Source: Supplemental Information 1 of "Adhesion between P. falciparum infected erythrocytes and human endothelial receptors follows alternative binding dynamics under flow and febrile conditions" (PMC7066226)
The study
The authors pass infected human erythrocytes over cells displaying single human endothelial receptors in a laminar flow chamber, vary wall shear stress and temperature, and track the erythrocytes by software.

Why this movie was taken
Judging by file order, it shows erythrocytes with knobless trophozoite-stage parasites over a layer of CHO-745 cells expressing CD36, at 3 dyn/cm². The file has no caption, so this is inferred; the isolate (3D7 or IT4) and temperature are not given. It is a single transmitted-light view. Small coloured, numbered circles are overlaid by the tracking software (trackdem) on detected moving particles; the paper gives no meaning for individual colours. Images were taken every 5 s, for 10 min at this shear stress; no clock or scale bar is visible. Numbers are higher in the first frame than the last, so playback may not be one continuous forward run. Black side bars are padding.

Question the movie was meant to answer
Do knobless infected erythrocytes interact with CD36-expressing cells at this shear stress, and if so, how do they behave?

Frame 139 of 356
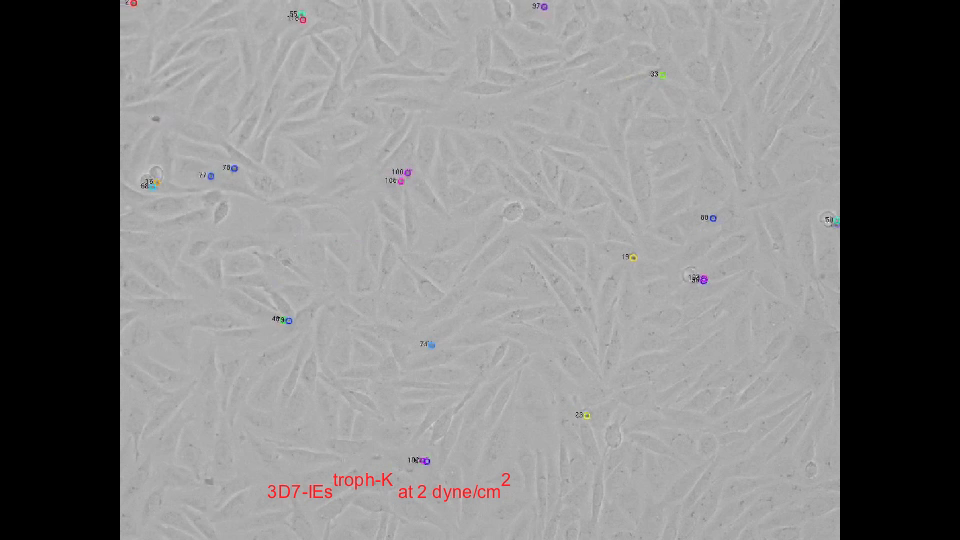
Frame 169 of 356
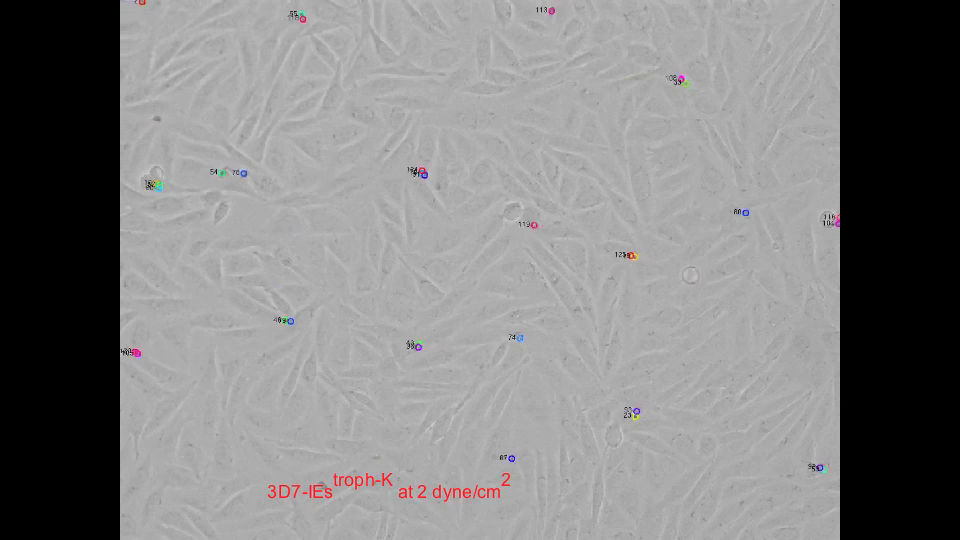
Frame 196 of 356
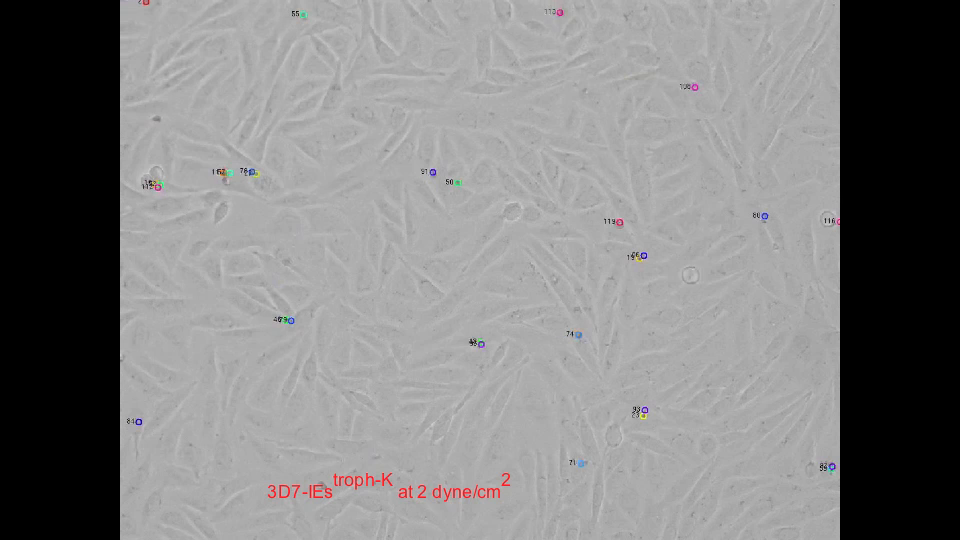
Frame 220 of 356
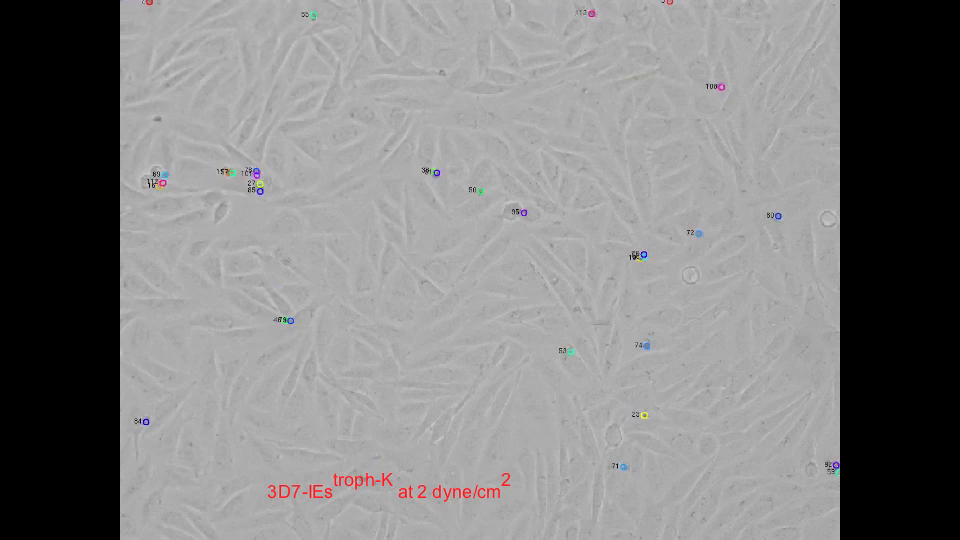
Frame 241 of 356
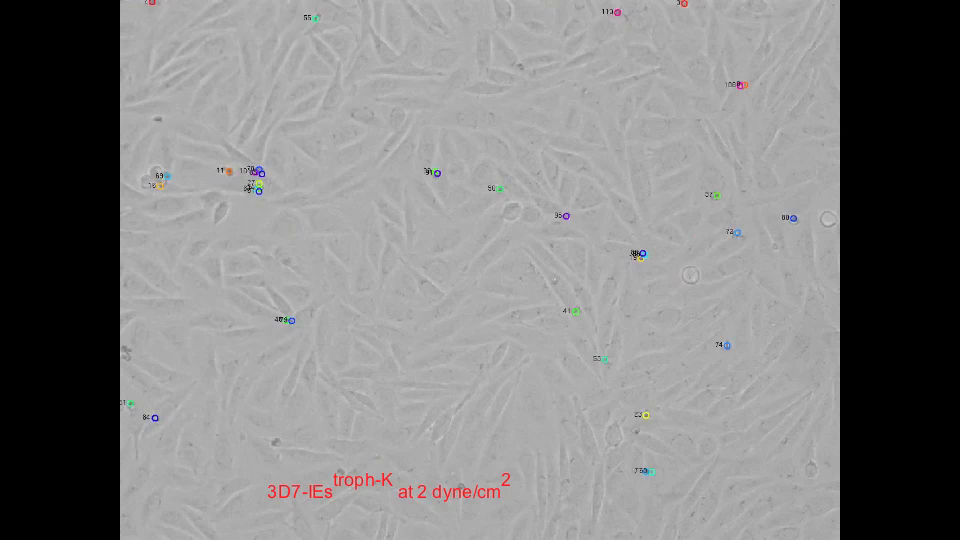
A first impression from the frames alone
Two cells about a minute apart are first marked at nearly the same site and follow the same lane with similar local speed changes. Seen: track 74 is first present in the sampled frames at 132, and the 43/90 body is present at practically the same site at 169. Both cross the same stretch of layer in roughly 40 frames. Each moves fastest on the same downstream part of that stretch and slows at about the same place beyond it. Their paths later diverge. Inference: the notes stress bond turnover cell by cell, but this repetition suggests that the ground can also set the pace, through CHO contours, a CD36-rich patch or local flow shaped by neighbouring CHO cells. The common starting site could be a preferred capture point. Two passages are few, so coincidence is possible.

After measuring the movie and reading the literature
Two rolling cells' shared lane is probably coincidence
Two malaria-infected red cells first appear at the same spot and speed up alike at first, but further along they pause in different places, a third cell on the lane does not repeat their pauses, and one unrelated cell elsewhere speeds up in the same way, so this movie does not show that the ground sets their pace.

The test that would settle this, many cells per lane with a CD36 or height map, cannot be run here; the tests that could be run mostly came out against the claim, with small counts.

Two infected red cells appear about a minute apart at one spot on a CD36-expressing layer and roll down the same lane. Does the ground set their pace? The caption in the file says 3D7 knobless trophozoites at 2 dyn/cm2, not 3.

The shared start is real. Cell 74 first appears at (419.5, 347.5) in frame 130; the second (markers 43 and 98, later 53) at (417.5, 345.5) in frame 169. Neither is visible just upstream one image earlier. Among 29 mobile starts, permuted positions give 0.17 such pairs on average, p = 0.16, and this pair was chosen by eye.

The shared pace holds only at first. Both cells speed up over 80-100 px, from about 5 to 13 and 18 px per image. Then they disagree. The first halts for three images at x~548, where the second runs at 17; the second slows at x~520-530, where the first runs at 10. Over 200 px the Spearman correlation is 0.21, p = 0.56.

Two further cells bear on it. A third, unlabelled cell crosses 519-556 in one image, past the others' pauses, and stops at x~585. And among 12 cells captured in the field, the best match to the first cell's acceleration is not the second cell but one far away at (156, 454): 4.7, 6.2, 8.0, 14.3 px per image against 4.8, 6.6, 9.1, 13.0. The same pattern can therefore arise on unrelated ground.

Evidence the other way: the two cells are still the second most alike of 66 pairs over that stretch, and start sites in MOESM2 coincide more than chance (p = 0.03-0.04, uncorrected). Three lane pairs here give mean r 0.26, p = 0.17, two of them positive; two in MOESM2 give 0.14, p = 0.36; MOESM3 gives none. A weak local effect is not excluded.

The parts of the source paper I read, with Figures 2 and 3, report averages and trajectories, not speed against position. The nearest paper I opened shows trophozoites flipping with oscillating speed, reproduced by simulations from cell shape, stiffness and knobs. Irregular pace thus needs no patterned ground, though cause is untested here. My reading is coincidence, about 70%; a local capture spot with a short pace-setting stretch, about 15-20%.

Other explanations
(1) A local capture point plus a short stretch that sets pace (contour, CD36 patch, local flow): ~20%. For: starts 2-3 px apart; first 80 px r 0.96, second of 66 pairs; paths within ~5 px in y until x~500. Against: an unrelated track matches A better; lane-pair tests not significant. The decisive test, many cells per lane with a CD36 or height map, cannot be run here. (2) Topography controlling pace along the whole lane: ~2%. For: B slows at 595-605 and C stops at 583-589, fairly near in x though ~25 px apart in y. Against: rho 0.21 over 200 px; opposite speeds at 520-548. Beyond x~550 paths differ by 9-14 px or more in y, so they no longer test the same ground. (3) Tracker artefact for the start coincidence: ~5%. For: static background is subtracted, labels can double on one cell, cell C is unlabelled. Against: bodies are visible under or between markers and absent one image earlier. (4) Reversed playback, making the site one of detachment: ~3%. For: labels count down with time in the tracked movies. Against: tracks present rise in the three tracked movies (main 11 to 25, MOESM2 12 to 33, MOESM3 26 to 34 with an early dip), as accumulation predicts.

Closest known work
Nearest opened: PMC6269544 (passages): single infected cells over endothelial monolayers; trophozoites flip with oscillating velocity, schizonts roll steadily, reproduced in simulations by cell shape, stiffness and knobs. Same: irregular trophozoite pace, explained by the cell. Differs: no comparison of cells on one site in the passages read. What would be left as new is successive cells sharing a site-specific speed profile, which is not established here. PMC7066226 (opened): same system, averages only. PMC3757042 (opened, passages): beta1 integrin gathers at infected-cell adhesion sites via CD36 within minutes; a possible way for a first cell to change a site, shown under adherent cells. PMC3665641 (opened, passages): adhesion under flow on CD36; no lane comparison seen. PMC5424350 (abstract only): glycocalyx shields CD36. Searches 27-30, 33, 34, 37 listed no report of the claimed pattern.

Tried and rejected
First tracker run without a fixed caption mask replaced by one with it. Whole-movie float array failed for memory. Repeated-stop-site count gave many sites in MOESM2/3, but fragmented labels inflate it, so it is not used for or against; it does mean the ground may matter at some sites. A general 'slow after capture, then faster' rule rejected: 7/12, 5/9, 5/9 cells. Conversion to micrometres not attempted: no scale bar in the movie.

